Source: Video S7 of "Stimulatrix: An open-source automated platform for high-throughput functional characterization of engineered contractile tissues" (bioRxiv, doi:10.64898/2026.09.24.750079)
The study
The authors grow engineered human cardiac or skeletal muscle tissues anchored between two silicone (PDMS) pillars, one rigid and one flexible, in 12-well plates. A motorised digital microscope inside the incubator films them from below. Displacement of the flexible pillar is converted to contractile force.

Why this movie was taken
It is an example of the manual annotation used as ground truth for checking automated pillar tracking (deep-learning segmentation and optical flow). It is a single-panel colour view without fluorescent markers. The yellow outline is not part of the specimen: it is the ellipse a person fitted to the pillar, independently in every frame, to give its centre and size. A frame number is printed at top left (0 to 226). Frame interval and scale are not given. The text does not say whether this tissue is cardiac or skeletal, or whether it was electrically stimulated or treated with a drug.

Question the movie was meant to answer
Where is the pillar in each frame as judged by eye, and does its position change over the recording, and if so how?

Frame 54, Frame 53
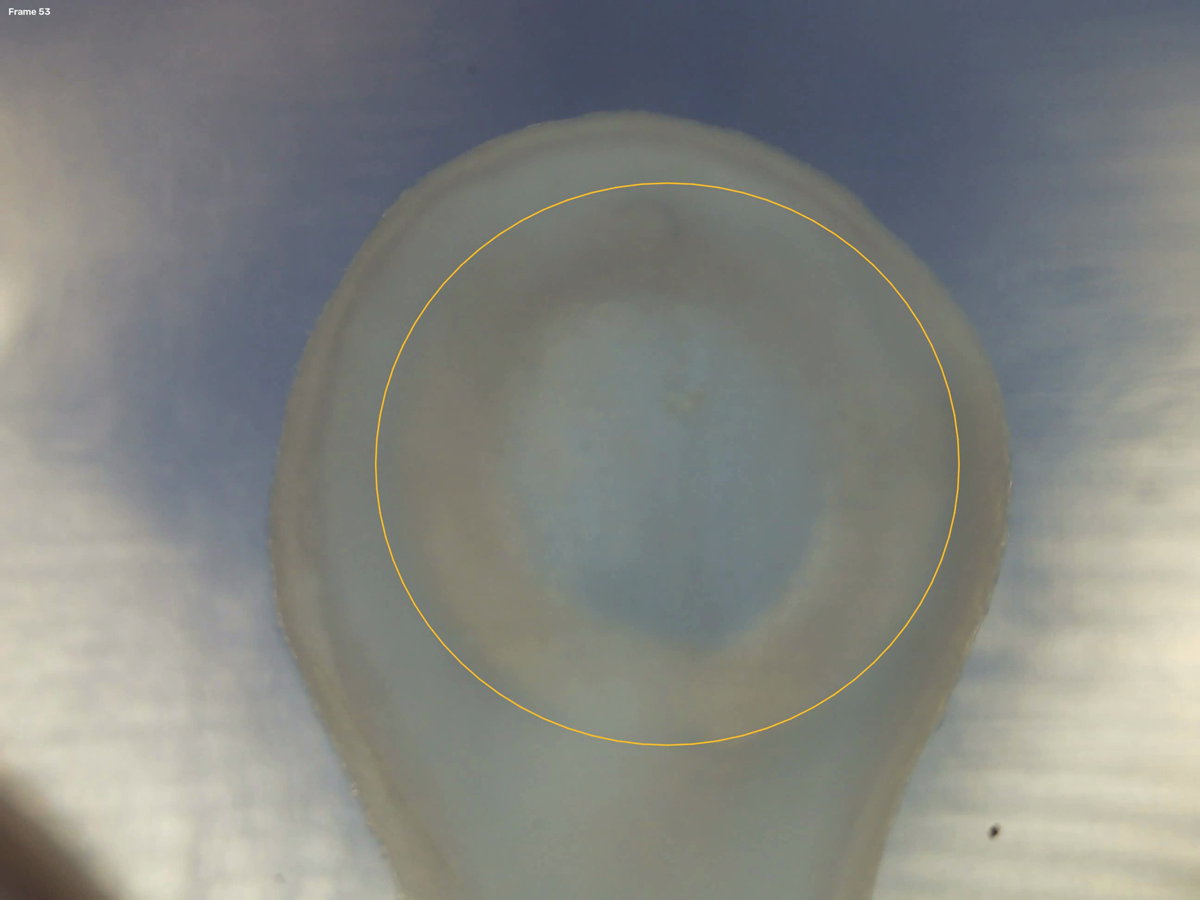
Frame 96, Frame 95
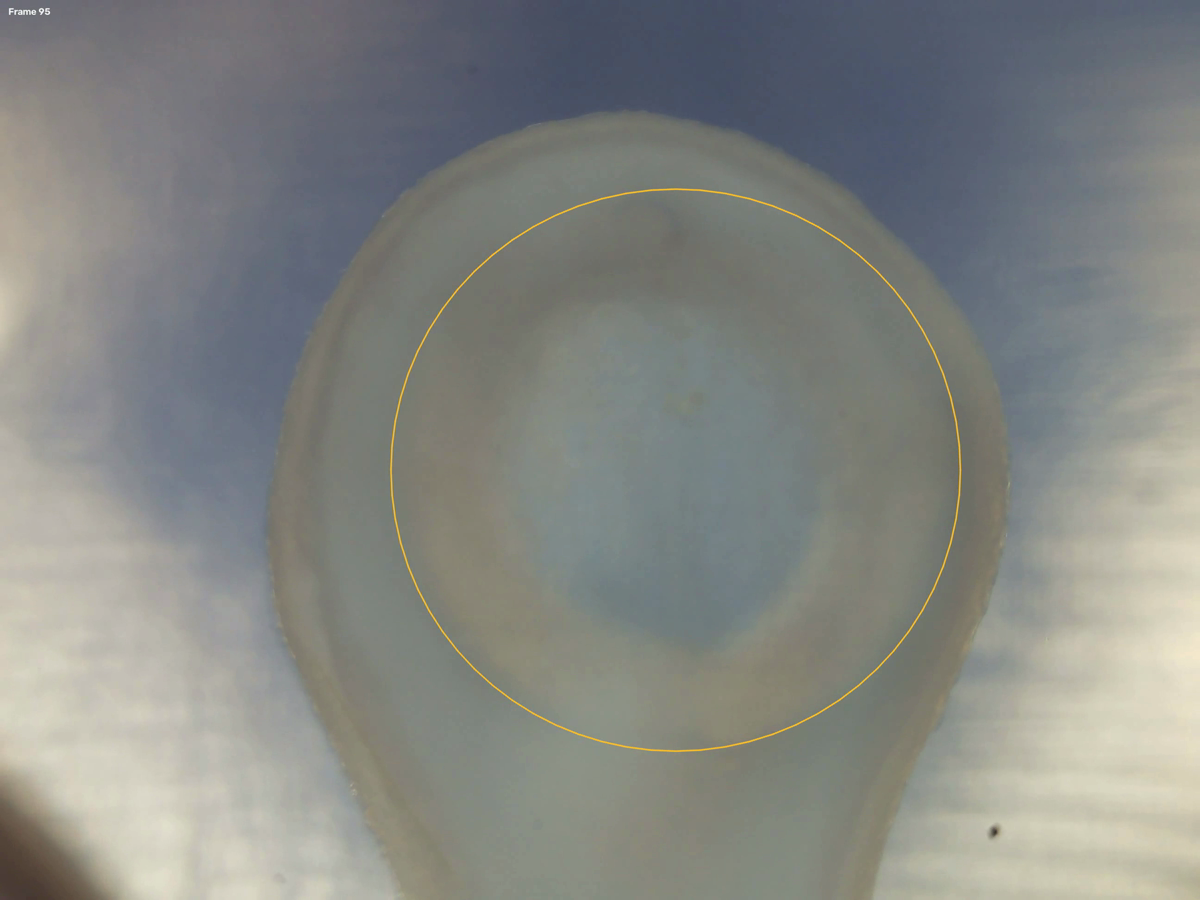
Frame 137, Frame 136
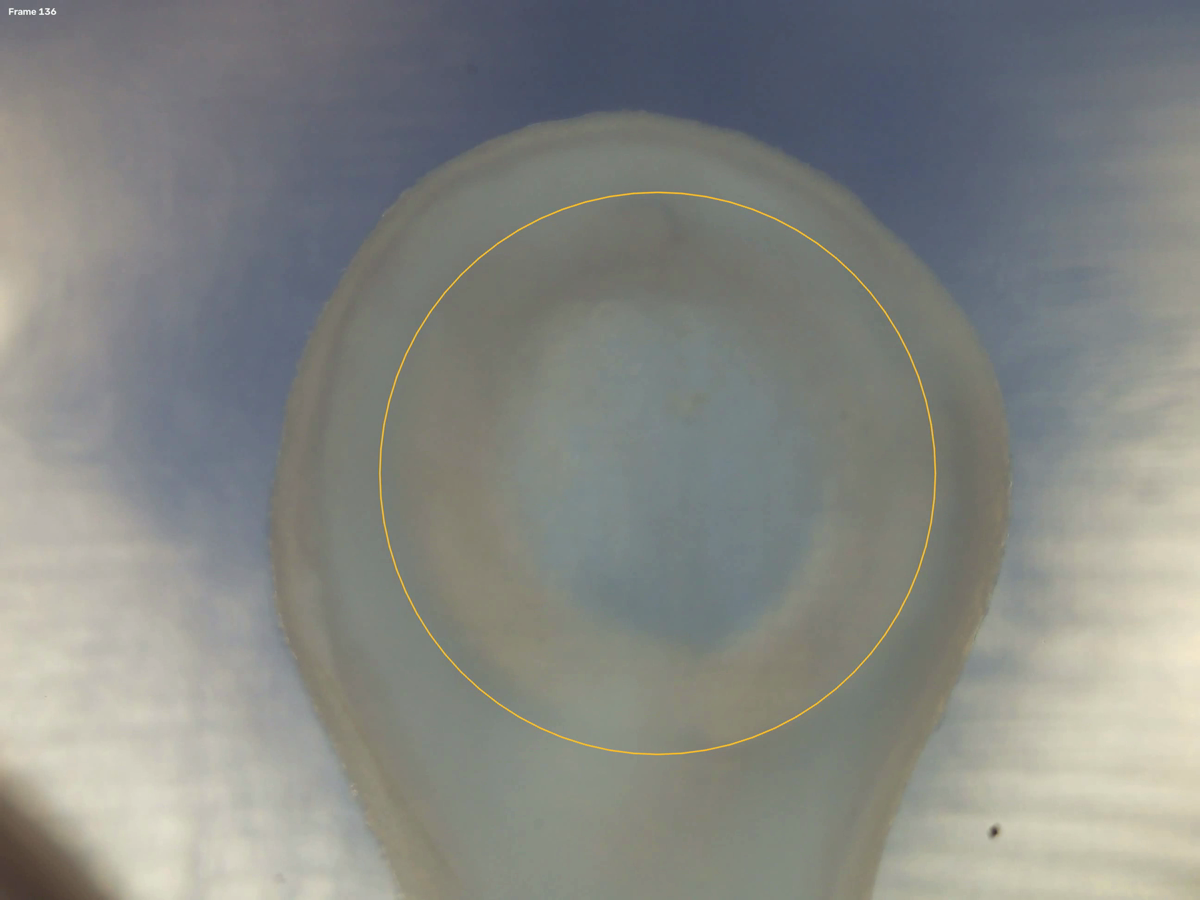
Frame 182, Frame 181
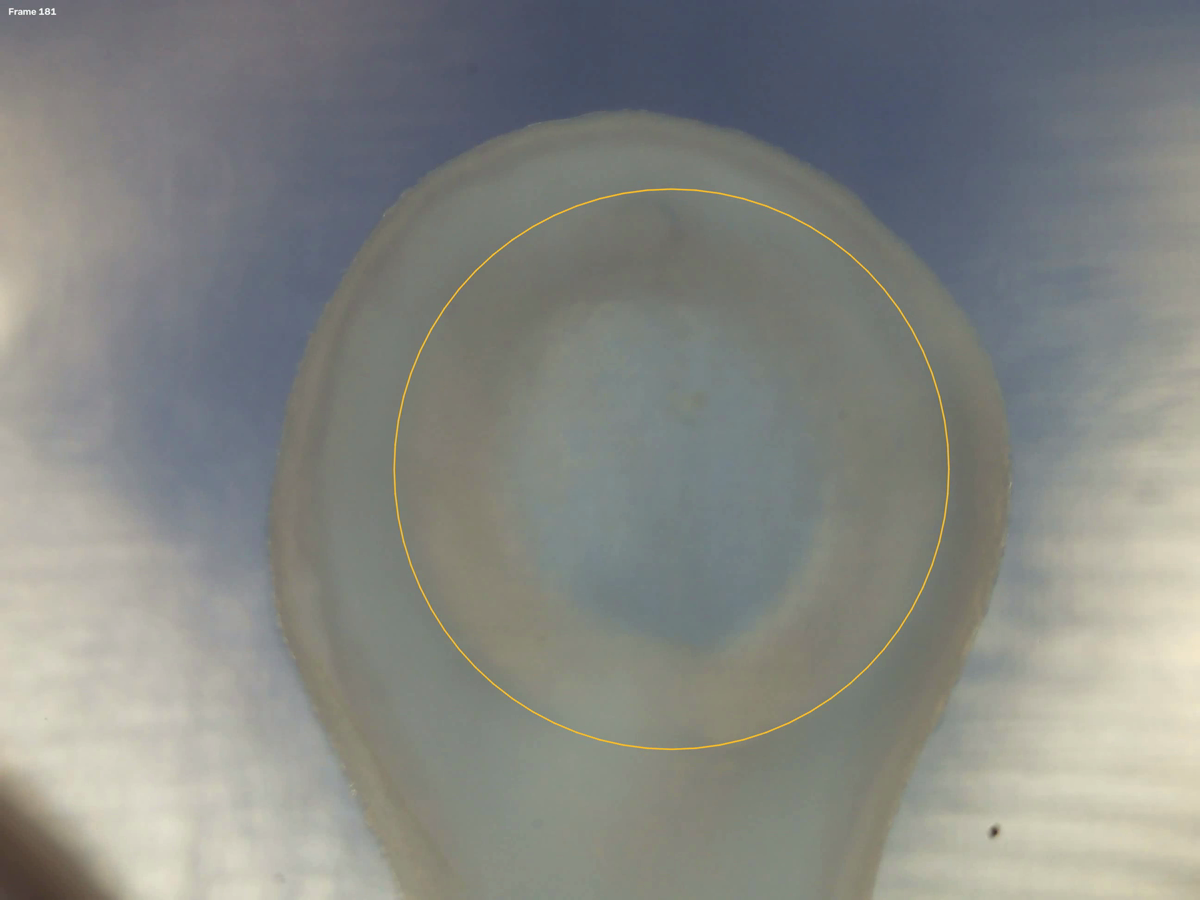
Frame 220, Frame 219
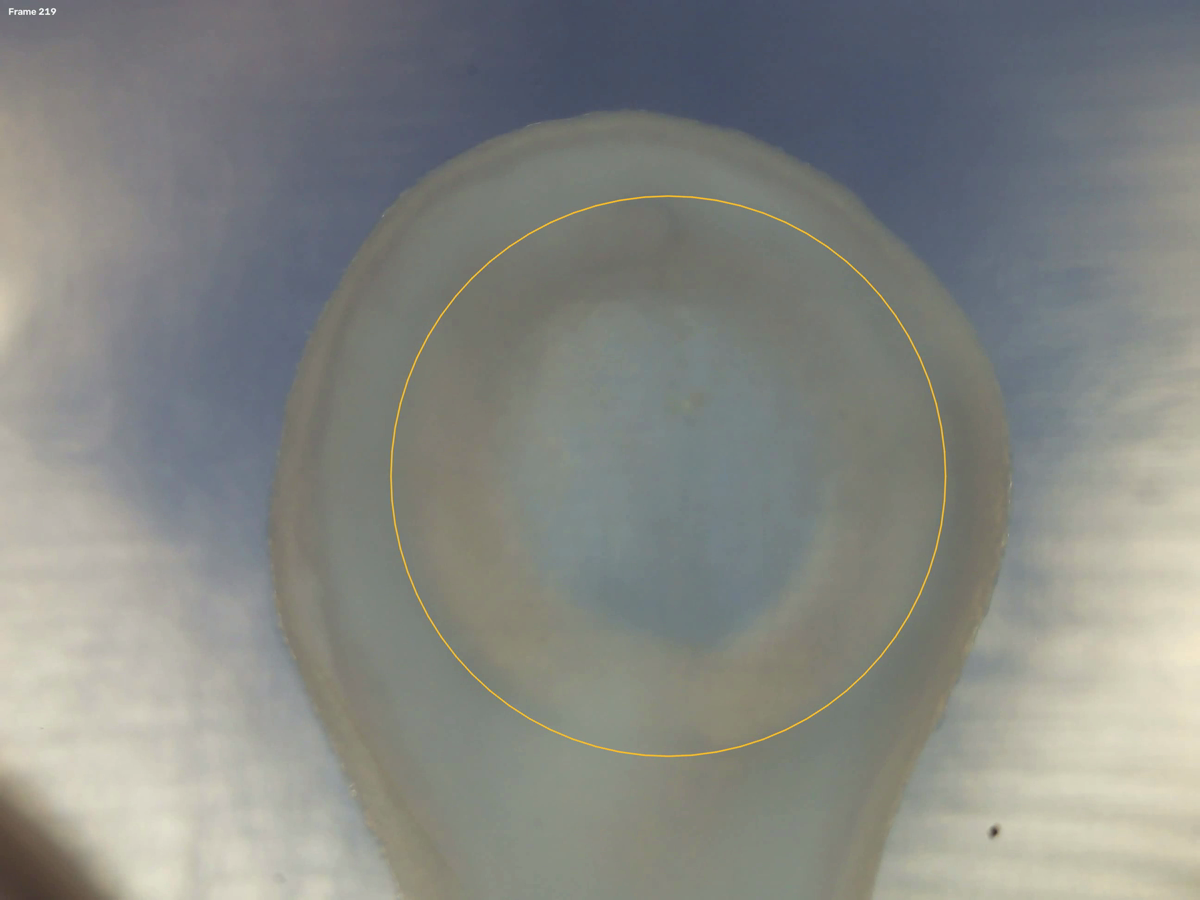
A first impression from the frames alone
Two pauses about 1.5-1.7 times the usual interval: rhythm reset, concealed activation, or cut/padded footage. Seen: onsets fall near clock 15, 38, 76, 98, 121, 143, 166, 189 and 224. Most intervals are 22-23 frames, but two are about 38 and 35. The usual spacing resumes at once after the first pause. Known: one dropped beat under fixed pacing doubles the interval, whereas an extra discharge that resets a pacemaker gives an intermediate pause. Inference: if a concealed discharge reset the rhythm, subtracting one normal cycle places it near clock 53 and 201, just after mechanical rest is reached and perhaps too early to raise visible force. Alternatives are irregular stimulation, duplicated frames, lost frames or joined clips. Lost frames alone would have to remove a whole twitch of about 10-12 frames. The first gap is only about 7 frames short of a double interval, so a remnant should show there, and none was noted.

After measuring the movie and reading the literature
Engineered muscle pauses twice in steady beating
A lab-grown contractile tissue that otherwise beats evenly waits about one and a half times the usual interval in 2 of 8 gaps between beats, and one of three other recordings plotted in the paper's videos does the same; the cause is untested, though ordinary irregularity of unpaced heart tissue is the likeliest.

The tissue contracts as a series of nearly identical twitches with two long rests. Tracking its cap in S4, the same recording without an ellipse, gives 8 intervals: 23.0, 37.7, 22.7, 22.8, 22.0, 22.9, 22.7 and 34.8 frames. Two of 8 are long, about 1.66 and 1.53 normal cycles. All 8 full beats reach 39.7-41.1 px, and the beat after the first rest is not noticeably larger. The beat after the second rest is cut off.

The cause could not be tested. There are no timestamps, stimulus log or electrical recording, and my attempt to use flicker as a frame clock failed.

What can be said is narrower. The rests are not padding: no frames repeat. No twitch above about 4% of a beat hides in the first rest; an injected movement of that size was recovered at only twice noise, smaller ones were not, and injection was not repeated in the second rest. A few residuals in both rests reach 2-2.5 SD of normal tails, among 48 comparisons, and are inconsistent between the rests. Lost frames would have to number about 8 in one rest and 11 in the other. Recordings with and without rests all have 226 or 227 frames, which argues against loss only if duration was fixed.

Recording A, plotted in S2 and S3, also has 2 of 6 long intervals, about 1.5-1.7 cycles, by point tracking and by segmentation. Recordings B and C have none by eye. Long gaps thus occur in 2 of 4 distinct recordings; whether A is a different tissue is not stated. The first pauses fall at different file times, but the second ones overlap, so timing does not exclude an acquisition fault.

I read the rests as intermittent prolongation of spontaneous beating in cardiac tissue (about 62%). Cardiac and unpaced is inferred: the paper says skeletal constructs did not beat spontaneously and cardiac ones were mapped unstimulated, but does not identify this recording, and a 10 s duration would give a 1 Hz cycle, as in skeletal pacing. A concealed resetting discharge is possible without positive evidence.

The opened figures (3, 4, 5, 7, S6) do not show this recording, and the passages searched do not discuss pauses. Irregular beating of stem-cell-derived pillar tissue is known (PMC13002374), as is stimulus-induced phase resetting (PMC12900431). This is one more case of a known kind. Its practical point is that a mean rate, such as 36.4 bpm for A, hides uneven rhythm.

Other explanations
1. Concealed discharge that resets the rhythm (about 10%). For: intermediate pause, normal spacing at once afterwards (pause 1 only; nothing after pause 2 is recorded). Against: implied times after the last onset differ (15 and 12 frames), no mechanical trace above about 4% of a beat, no larger next beat. Small positive residuals at lags 9-13 of pause 1 (up to about 2 SD) are not seen in pause 2. A discharge confined to pacemaker cells is not excluded.
2. Missed beat plus lost frames (about 11%). Needs about 8 and 11 lost frames, only inside the pauses. Against: S7, A, B, C have 227, 227, 227, 226 frames with or without pauses; this counts only if recordings were time-limited, which is not stated. Direct test failed.
3. Irregular stimulation or failed capture (about 10%). Failed capture of regular pacing predicts doubling, not seen. Irregular stimulation cannot be tested without a log.
4. Repeated or padded frames, or a splice (below 3%). No near-identical frames; difference spikes every 12 frames run through the file and look like codec keyframes.
5. Exit block between pacemaker and tissue: part of the leading class. 2:1 block predicts doubling; Wenckebach-type predicts progressive change, not seen.

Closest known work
Nearest opened: PMC13002374 (passages), hiPSC atrial 3D pillar tissues with measured beat irregularity, raised by inflammatory macrophages or GJA5 plus ATP1A1 knock-down. Same: pillar tissue, uneven intervals. Differs: atrial, perturbed; isolated 1.5-1.7 cycle pauses not described in the passages read. What is left as new is only this example and its interval ratios.
PMC12900431 (opened, passages): phase response curves of beating hiPSC-CM spheroids under optogenetic stimuli; shows reset is possible, but evoked, not spontaneous.
PMC6773847 (opened, passages): beat rate variability of hESC/hiPSC cardiomyocytes on electrode arrays; no force, no isolated pauses in passages read.
PMC6403385 (abstract only): scaling of inter-beat intervals in hiPSC-CM aggregates.
PMC4160570 (abstract only): drug-altered beating pattern in rat engineered heart tissue.

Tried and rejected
Flicker as a frame clock: peaks at 0.264 and 0.438 cycles/frame in one region did not survive a multi-region test, and inserting missing frames made no difference; no conclusion. An argument that A's pauses fall at different file times than S7's was dropped: A's second pause (about frames 170-216 at 20 fps, read) overlaps S7's second (193 onward), although the first pauses differ. Tracking S7 itself was biased by the drawn ellipse, so S4 was used. White-balance steps are regular only before pause 1. Flank tracking too noisy. Automatic peak reading missed A's first peak because of the crop, and its B/C picks include tracker glitches and an axis edge; B and C were judged by eye. No timestamps in the decoded data. First script failed on a library argument.

